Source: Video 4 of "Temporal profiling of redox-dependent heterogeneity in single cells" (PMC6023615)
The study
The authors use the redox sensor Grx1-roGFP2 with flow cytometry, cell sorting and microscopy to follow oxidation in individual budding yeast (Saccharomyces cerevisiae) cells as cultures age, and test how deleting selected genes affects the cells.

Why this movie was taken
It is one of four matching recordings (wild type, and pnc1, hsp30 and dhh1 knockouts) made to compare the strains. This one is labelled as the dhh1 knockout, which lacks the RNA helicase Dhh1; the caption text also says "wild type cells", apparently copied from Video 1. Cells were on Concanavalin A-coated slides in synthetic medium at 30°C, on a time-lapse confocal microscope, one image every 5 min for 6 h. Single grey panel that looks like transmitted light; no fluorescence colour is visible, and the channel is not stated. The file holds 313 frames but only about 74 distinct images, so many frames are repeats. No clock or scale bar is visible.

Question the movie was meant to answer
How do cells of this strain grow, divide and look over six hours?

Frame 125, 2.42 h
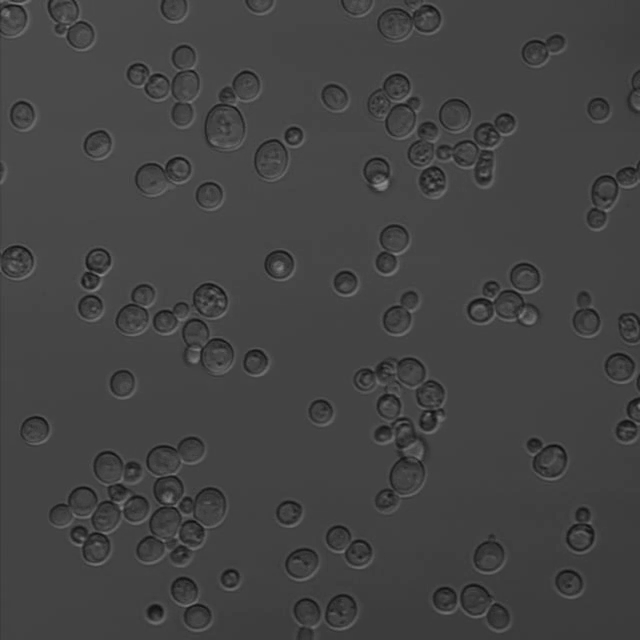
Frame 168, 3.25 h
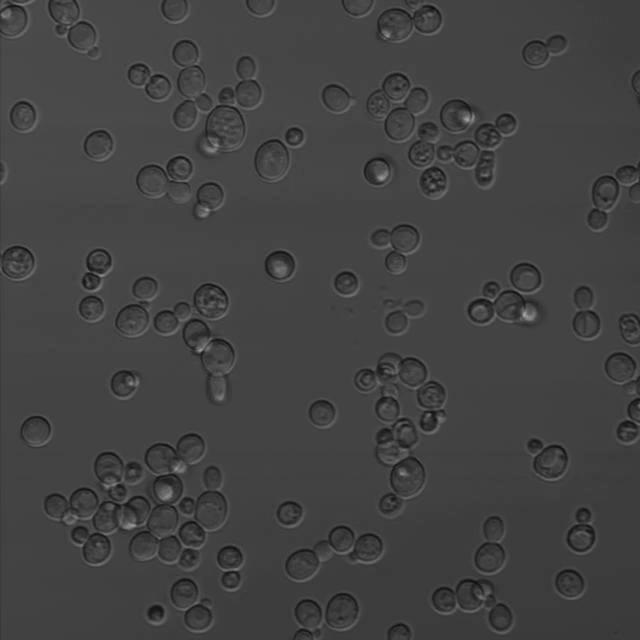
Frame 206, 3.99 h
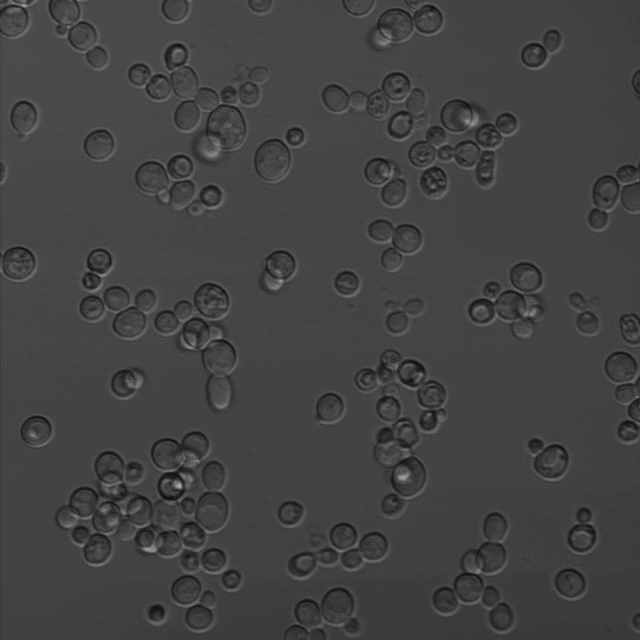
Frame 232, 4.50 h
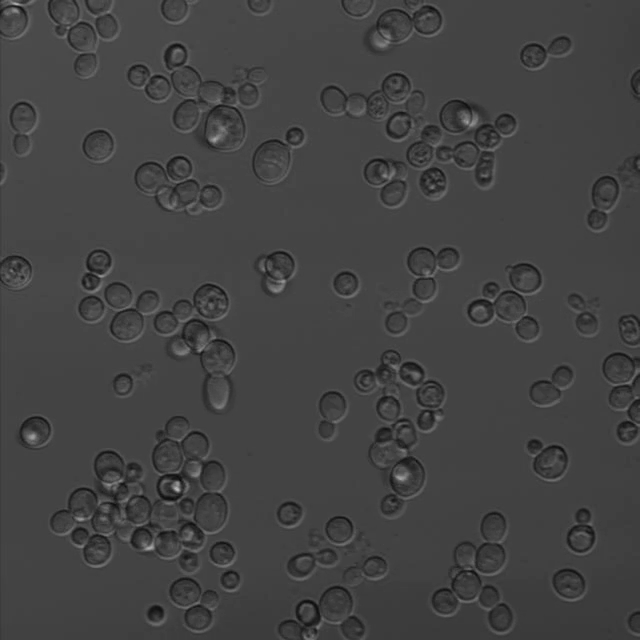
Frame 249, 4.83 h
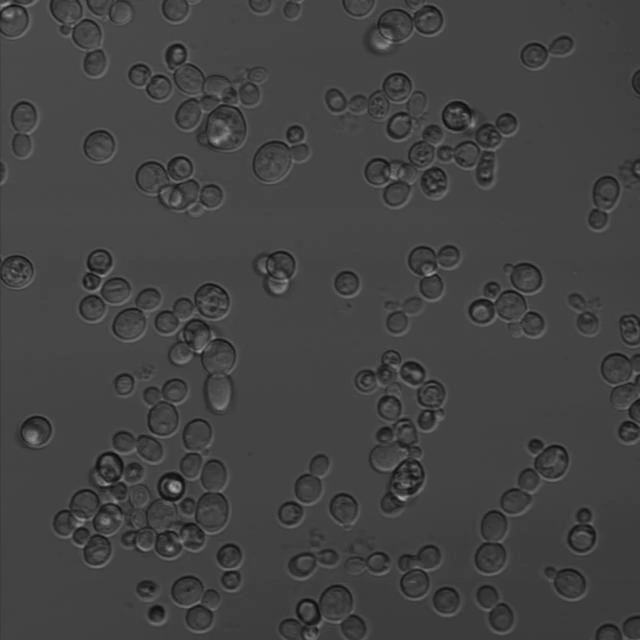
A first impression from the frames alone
Mother and bud collapse together at a late bud stage. Seen: the isolated mother that buds at 1.91 h is intact with a large bud at 3.00 h. By 3.08 h both bodies are smaller and paler, with specks near their junction. Similar joint collapses recur to 6.00 h. By the earlier notes, ten of the eleven bursting pairs with a known bud time collapsed 70-110 min after bud emergence. Known: this is about when the neck closes and the septum is built and digested. In other work dhh1 mutants lyse at 37°C and sorbitol improves their growth, but these cells are at 30°C. Inference: a weak septum or a still-open neck lets one rupture deflate both cells. If the neck is still open, one break is enough. If it is closed, two breaks are needed, which points to digestion of a shared septum. The eleven were selected because they burst, so the true risk per division is unknown.

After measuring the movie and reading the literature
Yeast mother and daughter burst together when dividing
In one dhh1-knockout yeast movie about 13 cells with a known budding time burst, about 11 of them 70-110 minutes after the bud appeared, usually with mother and bud shrinking in the same 5-minute step; similar pair collapses also occur in the sister movies, including wild type, so the gene's role is unproven.

What could not be tested comes first. These files cannot give a rate per division in the crowded sister strains, a light-dose effect, osmotic or DHH1 rescue, or whether the neck was closed. The one available test of strain specificity came out against it.

The observation itself is real. In the dhh1-knockout movie a mother with a nearly full-grown bud looks healthy, and in the next image both are small and pale, often bent at the junction, with debris beside it. In nine measured pairs the mother's outline area fell to 0.63-0.69 (9 of 9) and the bud's to 0.60-0.70 (7 of 9; two bud outlines were poor). Neighbours stay sharp and ghosts persist, so this is not a focus change. Loss of turgor by rupture is the natural reading, but it is inferred.

The timing claim largely holds. About 11 of 13 collapses with a known bud time came 70-110 min after bud emergence, the others at ~125 and 175 min. In three of the 13 the bud was out of plane, so joint collapse is not seen there.

Several results count against a simple dhh1 septum defect. Joint collapse also occurs in the sister movies: at least two pairs in wild type (one partly hidden), about five or six in hsp30, one in pnc1; bud age was not measured there. Many dhh1 divisions survive: about 12 of ~26 buds emerging before ~190 min ended in collapse, none of the ~8 earliest, and nothing burst before ~185 min. At least one dhh1 cell shrank beside an attached, healthy partner. Late onset suggests accumulated light, chamber conditions or delayed recovery as well as division; two adjacent hsp30 cells darkening at ~50 min are an exception. The dhh1 movie does have the most events (about 14) in the sparsest field, so a raised risk is plausible but unmeasured.

The source paper reports stress, slow growth and 'a significantly higher rate of apoptosis' in dhh1, citing these videos. The passages, Figure 7 and its supplement 2 do not show bursting pairs. Elsewhere, dhh1 cells are known to lyse, severely at 37°C, through raised LRG1, and fission yeast rgf3 mutants 'lyse as couples during cell separation'. This is a new case of a known kind. What is new is the paired collapse and its timing here, and its presence in all four movies.

The deciding experiment images all four strains side by side at equal density, varies light dose, counts every division, and adds a ring marker, sorbitol and LRG1 deletion.

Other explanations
1. Imaging or chamber stress (light, medium, ConA), with division as the weak moment: about 50%, overlaps with the best explanation. For: no dhh1 pair burst before ~185 min; seen bursts in hsp30 mostly from ~190 min and in wild type from ~250 min although those strains divide from the start. Against: in hsp30 two adjacent cells darken at ~50 min (not shown to be mother and bud) and a large cell at ~155 min. Light dose is not recorded. Slow recovery of dhh1 cells could also delay onset.
2. Mother and bud still share cytoplasm, so any rupture empties both, with no septum defect: about 35%. For: simultaneity. Against: G at 175 min, unless cytokinesis had failed.
3. Apoptosis, the paper's word: about 10% for these events. For: reported in dhh1. Against: one-step shrinkage of two bodies with spilled contents. No death marker was imaged.
4. Focus shift, drift, repeated frames: <3%. Neighbours stay sharp, ghosts persist, debris appears.
5. Independent deaths: very unlikely for the nine measured pairs, but single collapses do occur.

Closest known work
Nearest, opened: PMC5040787 (passages). Same gene: dhh1 mutants show weak lysis and fail to grow at 37°C, improved by sorbitol (data not shown) and rescued by LRG1 deletion. Differs: growth assays, no time-lapse or pair collapse in the passages read.
PMC8471060, opened (review, passages): fission yeast rgf3 cells 'lyse as couples during cell separation', as in rho1 mutants; suppressed by loss of Eng1 (unpublished). In budding yeast, CWI control of Chs1 matters when chitinase is in excess. Same kind of event; different organism for paired lysis.
PMC3897418, opened (passages): Ssd1 represses translation of Cts1 and other wall hydrolases; mechanistic parallel only.
PMC8706178, not opened (abstract in search): echinocandins, cytokinesis and death in fission yeast.
What is left as new: the joint collapse and its bud-age timing in a dhh1 time-lapse at 30°C, and that it also appears in the matching wild type, hsp30 and pnc1 movies.

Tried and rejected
The automatic search for abrupt stable changes also picks up arriving, drifting and defocused cells, so it was used only to find candidates, not to count; it recovered known dhh1 bursts and found hsp30 and pnc1 pairs. Top wild-type candidates were mostly moving cells, so it is insensitive there and misses are likely; the wild-type pairs were found in the tiles. A rate per division was not obtained: crowding and stacking in pnc1 and hsp30 make denominators unreliable. D and E2 bud outlines not used. Focus, drift and repeated frames rejected as causes.

